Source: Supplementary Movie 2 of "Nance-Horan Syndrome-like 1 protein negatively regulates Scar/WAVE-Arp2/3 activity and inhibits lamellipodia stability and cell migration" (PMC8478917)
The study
The authors ask where NHSL1, a little-studied relative of the Nance-Horan Syndrome protein, sits in cells, what it binds, and what part it plays in cell migration, mainly using B16-F1 mouse melanoma cells, which form large lamellipodia on flat surfaces.

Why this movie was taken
It is a control for the localisation of tagged NHSL1. Signal from a fluorescent protein can look stronger simply where a cell is thicker (space filling). A living B16-F1 cell therefore co-expresses EGFP-NHSL1 and mScarlet-I, a cytoplasmic protein that serves as the space-filling reference. Three greyscale panels show the same cell: left, EGFP-NHSL1; middle, mScarlet; right, "subtracted", the mScarlet signal subtracted from the EGFP signal in each frame. The printed clock (min:s) runs from 00:00 to 02:30 over 31 frames, about 5 s per frame; the description says every 10 s, so the interval is uncertain. A scale bar is drawn; its length is not given in the text available (20 µm in similar movies of the paper).

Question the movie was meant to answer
How is EGFP-NHSL1 signal distributed in the cell over time, and how much of that pattern is explained by space filling?

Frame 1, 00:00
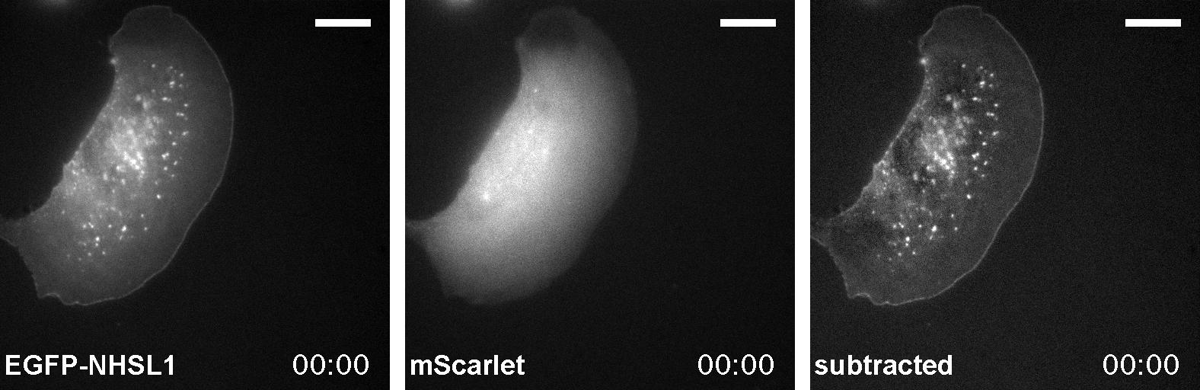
This B16-F1 melanoma cell has the crescent shape of a polarised crawler: a broad, convex lamellipodium in front and a thicker body against the concave rear, though a single frame cannot show that it is advancing. In such cells, Rac activates the Scar/WAVE complex at the front membrane, and WAVE switches on Arp2/3 to build the branched actin that pushes the edge forward. A protein concentrated at that membrane is well placed to tune protrusion, so the experiment asks whether NHSL1 truly accumulates there.

Freely diffusing mScarlet reports how much cytoplasm lies in the light path. It is strongest over the body and fades smoothly into the thin lamellipodium, with no line at the front edge. EGFP-NHSL1 instead marks a fine, almost continuous rim along the convex front and round the lower margin, plus many puncta around the body and into the base of the lamellipodium. Both survive subtraction, so thickness does not explain them. A thinner NHSL1 line along the concave rear is less secure, because mScarlet also ends abruptly there. The diffuse NHSL1 haze rises and falls with mScarlet, in nearly the same proportion over body and lamellipodium, as a soluble pool would; subtraction removes only a little over half of it. The puncta are probably vesicles or protein assemblies, but no marker identifies them. mScarlet also has a few small spots near the rear, perhaps protein in lysosomes, so individual central puncta need caution.

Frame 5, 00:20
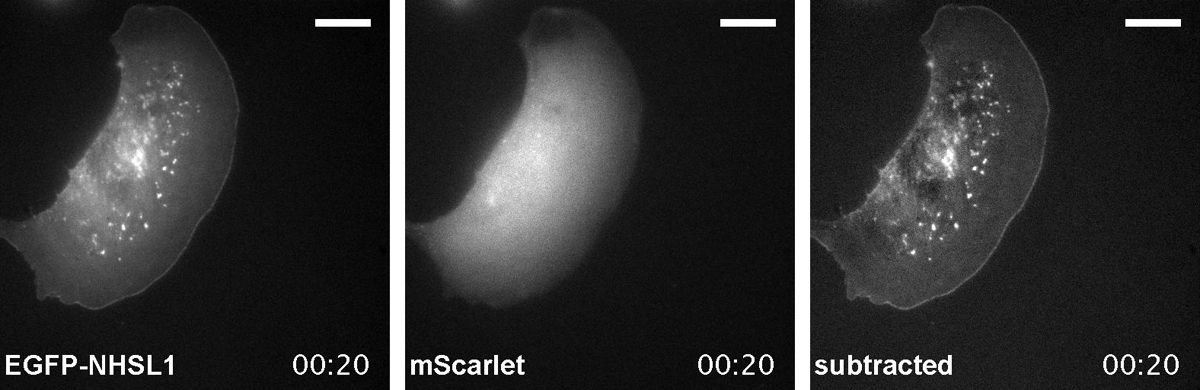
The cell is crawling: over this interval its convex front advances by roughly a tenth of the scale bar, and the concave rear moves forward by a similar amount, while the lower rear corner stays nearly in place, probably still adhering. Front and rear are therefore coupled, presumably with Arp2/3-driven actin assembly pushing the front and actomyosin contraction with adhesion release bringing up the rear, though neither is labelled here.

The NHSL1 rim travels with the advancing membrane instead of being left behind in the lamellipodium. NHSL1 is thus probably held at, or continually re-recruited to, the membrane and its actin-assembly machinery, and this movie cannot separate the two. mScarlet still shows no rim, so edge thickness does not explain it.

The NHSL1 puncta move forward with the body while shifting relative to one another, which suits mobile vesicles or assemblies better than sites anchored to the substrate. The largest mScarlet spot also persists near the rear, so the caution about central puncta stands.

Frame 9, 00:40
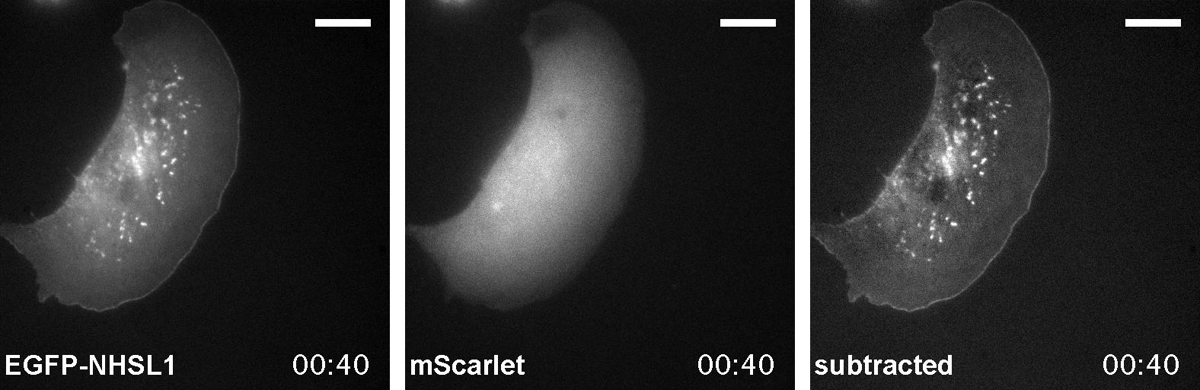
The cell keeps crawling at nearly the same pace: its convex front gains a little under a tenth of a scale-bar length along the upper part and slightly more along the lower flank, its upper end extends to the limit of the field, and the concave rear comes forward by just over a tenth while the lower rear corner holds. Such even progress fits actin assembly at the front outpacing retrograde flow by a steady margin, although actin is not visible here.

The NHSL1 rim keeps its strength on this steadily moving front, and mScarlet still fades out with no matching line.

NHSL1 puncta keep rearranging around the body, and the central cluster draws out into a more elongated group. Several puncta now look like short rods, which could be vesicles being transported, tubular membrane or neighbours lying together; motion during exposure could also contribute.

mScarlet shows a small, persistent dark patch ahead of the rear margin, probably a vacuole or other organelle that excludes cytosol. The reference therefore reports accessible cytoplasm, not thickness alone, and its persistent bright rear spot still limits interpretation there.

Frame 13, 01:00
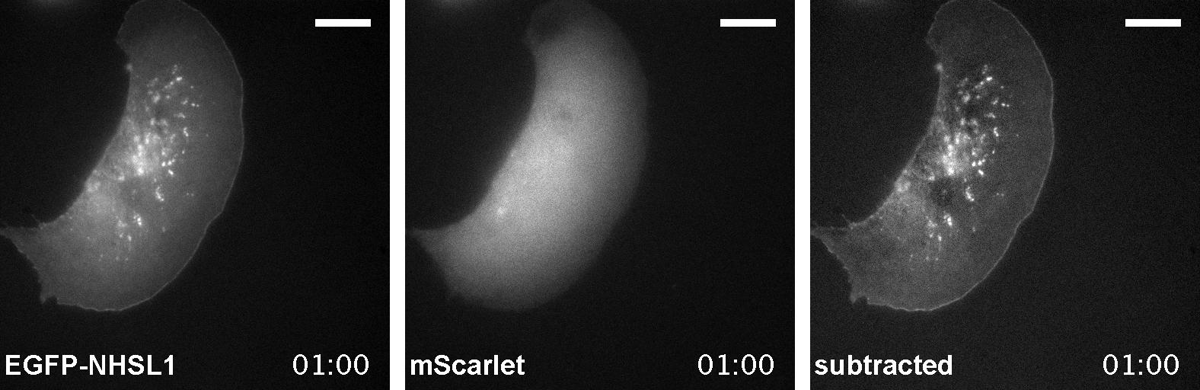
The cell keeps crawling at the same pace, and its rear moves at least as far as its front. The convex edge gains a little under a tenth of a scale-bar length, while the middle of the concave rear draws in by slightly more than a tenth and the lower rear corner still holds. This fits local adhesion release and actomyosin contraction between more firmly attached corners, although neither process is labelled.

The NHSL1 rim stays on the front membrane, thin and somewhat uneven along its length, and mScarlet again has no counterpart. This suggests sustained recruitment rather than a brief burst tied to one protrusion.

The elongated central NHSL1 group loosens into more separate puncta, and fewer bright ones remain toward the lower part of the cell. Rearrangement without a common direction suits vesicle traffic or mobile assemblies, but puncta leaving focus could also explain the losses. By contrast, the bright rear mScarlet spot shifts gradually forward with the nearby margin, as an organelle carried with the body would.

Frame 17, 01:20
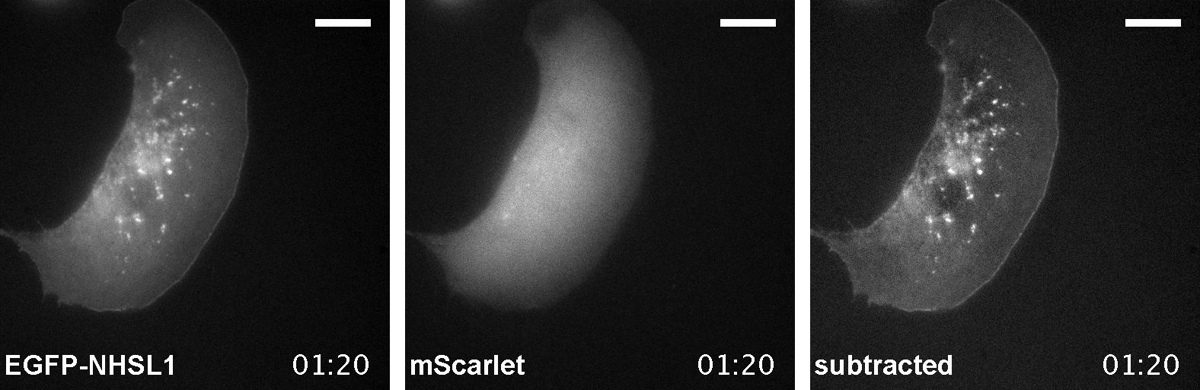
The cell keeps crawling with front and rear coupled: the upper part of the convex front gains a little under a tenth of a scale-bar length and the concave rear moves by a similar amount, while the lower rear corner again holds. The small unevenness along the lower flank of the front smooths out, probably because local protrusion rates differ from place to place. The NHSL1 rim follows this changing contour without an mScarlet counterpart, again favouring continual recruitment at the membrane.

NHSL1 puncta keep regrouping, and several now lie around a rounded hollow in the NHSL1 signal below the central cluster. mScarlet is not depleted there, so the hollow is not simply thin cytoplasm. It could be the nucleus, which small mScarlet can enter and large EGFP-NHSL1 may not, but no nuclear marker tests this.

The bright mScarlet spot advances with the rear and fainter spots are visible nearby. The dark patch becomes less distinct, perhaps as an organelle changes shape or focal position.

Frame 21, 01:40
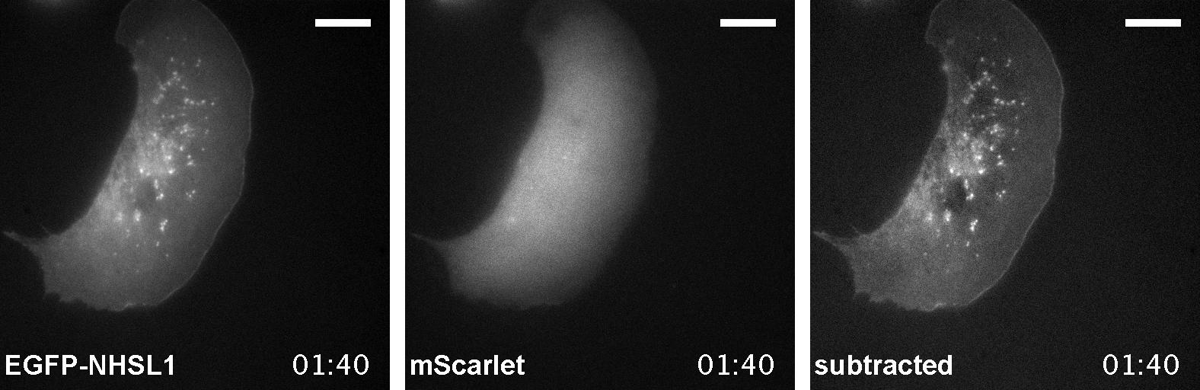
The cell keeps crawling, but its front no longer advances evenly: the upper part gains a little under a tenth of a scale-bar length, while the flank just below it nearly stalls and forms a very shallow inward bend. Local differences in actin assembly, adhesion or membrane tension could cause this, but none is labelled. The NHSL1 rim follows the bend without an mScarlet counterpart, so NHSL1 remains at the membrane where net protrusion briefly pauses.

The lower margin behaves differently. Its outward movement stops, small scallops spread along it from the rear corner, and the NHSL1 line breaks up there until only short bright stretches remain. NHSL1 may be leaving a margin that has stopped protruding, although a margin lifting out of focus would look similar.

The middle of the concave rear still moves forward by about a tenth. The tail, which reached beyond the field before, has thinned to a spike and its tip now comes into view, as an attached tail being drawn in under tension would.

NHSL1 puncta continue regrouping, and the hollow becomes clearer as it moves forward with the body. It is only about half a scale bar across, so the nuclear interpretation is weaker; an organelle or a gap in the NHSL1 haze is also possible.

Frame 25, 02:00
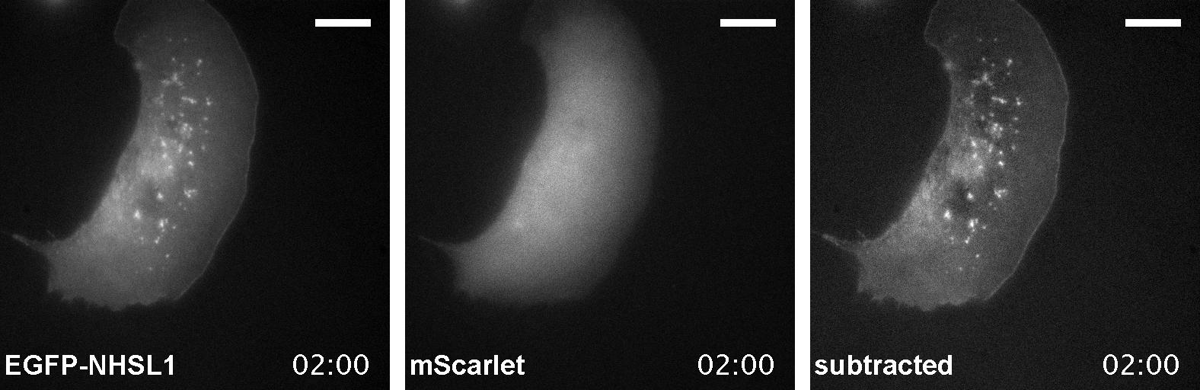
The crawling cell keeps its front and rear coupled, and the lagging flank of the front moves again at about the pace of its neighbours, so the shallow bend travels forward without yet filling in; the upper edge gains a little under a tenth of a scale-bar length. The near-stall was therefore local and brief, as expected if protrusion rates fluctuate along one lamellipodium. The NHSL1 rim stays on this front through stall and restart, without an mScarlet counterpart.

Along the lower side, the margin has switched to slow retraction, drawing in by roughly a twentieth of a scale bar, and the switch is spreading toward the front. It is scalloped, and its NHSL1 line is now missing along most of the retracting stretch. The margin also looks softer than before, so defocus may contribute.

The concave rear advances by about a tenth of a scale bar, carrying the bright mScarlet spot with it. The tip of the narrowed tail pulls in by a similar distance or slightly more, leaving a fine thread behind it like a retraction fibre, so its adhesion is yielding.

NHSL1 puncta keep regrouping, some into star-like clusters. The hollow persists among them. The fainter mScarlet spots fade, so they may have left focus.

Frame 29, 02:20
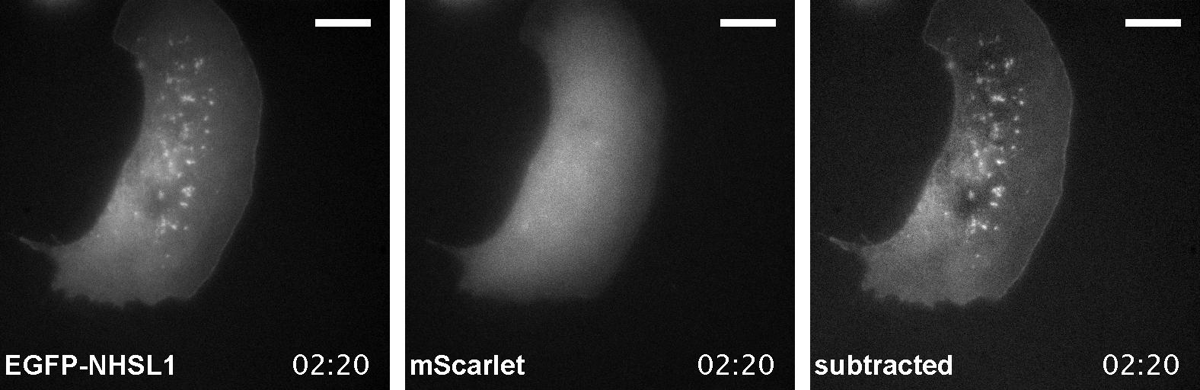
The crawling cell now advances along most of its convex front. The upper edge gains a little under a tenth of a scale-bar length, the flank that had lagged gains slightly more so its shallow bend nearly flattens, and the lower flank moves outward farther still. Protrusion therefore varies along the lamellipodium, probably through local changes in actin assembly or adhesion. NHSL1 stays as a thin but fainter rim on this moving membrane, still with no mScarlet counterpart. The lower margin stays scalloped and draws in slightly, fitting a side edge that retracts between small adhesions, and its NHSL1 line is lost over a longer stretch, toward the front.

The concave rear again keeps pace, and the tail tip comes in by a little over a tenth of a scale bar, still trailing a fine thread; its adhesion keeps yielding as the body pulls away.

NHSL1 puncta continue regrouping, but the hollow persists and travels with the body, so a chance gap between puncta now looks less likely. A small mScarlet spot appears among the central puncta and lasts, perhaps a compartment returning to focus. Coincidence with NHSL1 is uncertain, so the rim remains the cleaner evidence of enrichment beyond space filling.

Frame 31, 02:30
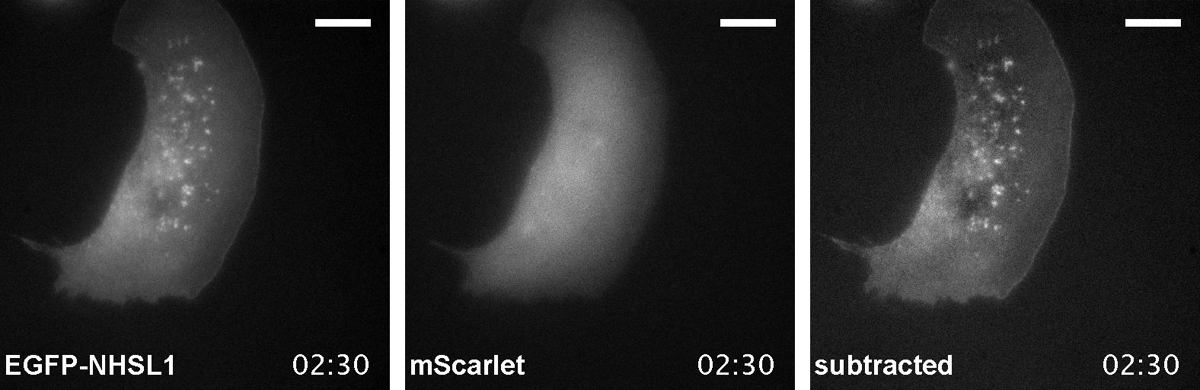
The cell is still crawling at much the same pace: over these ten seconds its upper front and concave rear each gain a few hundredths of a scale-bar length, and the tail tip hardly shifts. NHSL1 keeps its thin rim along the convex front, with no mScarlet counterpart, so rim enrichment has lasted through advance, stall and recovery. The rim stands out only about half to two-thirds as strongly as at the start, and the puncta are blurrier too, so focus as well as bleaching probably weakens it. Cytosolic mScarlet rules out thickness as the cause of the rim, but it does not control for extra or folded membrane at the edge.

The NHSL1 puncta regroup slightly, and small ones become visible ahead of the hollow, having either moved or come into focus. The central mScarlet spot briefly elongates and then looks compact again, as a mobile compartment might, while the rear spot turns more diffuse.

Subtraction now leaves a conspicuous haze in the lower, rearward body. NHSL1 signal there is no higher than at the start; mScarlet has dimmed by almost a third while NHSL1 has lost only about a tenth overall, so a fixed subtraction removes less. The haze is therefore mostly incomplete correction, not a new NHSL1 accumulation.

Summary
This melanoma cell crawls steadily from 00:00 to 02:30. Its upper front advances by about 0.6 of a scale bar, its lower flank by up to one bar and its concave rear by about 0.9. The tail, which first extends beyond the field, thins throughout; its tip comes into view near 01:40 and then pulls in, trailing a fine thread. In such cells, Rac, Scar/WAVE and Arp2/3 build the actin that pushes the front, and actomyosin contraction with adhesion release brings up the rear; none is labelled here.

EGFP-NHSL1 marks the front membrane throughout, including a local near-stall around 01:40 whose shallow bend flattens by 02:20. Continual recruitment or membrane retention would both explain this; NHSL1 has been reported to bind the Scar/WAVE complex and sit with it at the lamellipodial edge (PMC11871229). The lower margin instead stops protruding, becomes scalloped and retracts slowly from about 01:40, and loses its NHSL1 line.

NHSL1 puncta move forward with the body and regroup throughout, probably as vesicles or mobile assemblies. mScarlet fills the body and thins smoothly toward the front.

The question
The movie answers this clearly for the front and partly for the interior. NHSL1 forms a thin rim along the convex front throughout, mScarlet has no matching line, and the rim survives subtraction, so space filling does not explain it. Extra or folded membrane remains uncontrolled. A fainter NHSL1 line along the concave rear is less certain, because mScarlet also ends abruptly there.

Most puncta also survive subtraction, though a few mScarlet spots call for caution near the rear and centre. The diffuse NHSL1 follows mScarlet closely over body and lamellipodium, as a soluble pool would. Subtraction leaves part of it, and leaves more with time because mScarlet dims by almost 30% and NHSL1 by about 10%; the late haze in the lower body is mostly this, since NHSL1 signal there does not rise. This is one cell.

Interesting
First, the NHSL1 line is lost from the rear corner of the lower margin first, then progressively toward the front between about 01:10 and 02:20, as that margin stops protruding and retracts. The rim persisted through the brief front stall. NHSL1 may leave edges that switch to lasting retraction. In another movie of this study, a cell's scalloped side margin lacks both NHSL1 and the WAVE-complex subunit Nap1 while its front keeps both. Confidence is moderate: the front rim also loses a third to half of its contrast here, so focus contributes. Edge kymographs of NHSL1 with Nap1 and a membrane dye would show which changes first.

Second, distinct NHSL1 puncta fall from about 70 to 45, with the largest proportional loss in the lower body. They might dissolve or be transported away. Confidence is low, because the puncta also blur over the movie. Z-stacks, photoconvertible NHSL1 and endosome markers would help.

Third, a rounded hollow in NHSL1, recognisable from about 00:20 and about half a scale bar across, travels with the body without matching mScarlet loss. It may be a compartment that excludes NHSL1 but admits mScarlet. Confidence is low to moderate; nuclear and organelle dyes with z-stacks would test it.

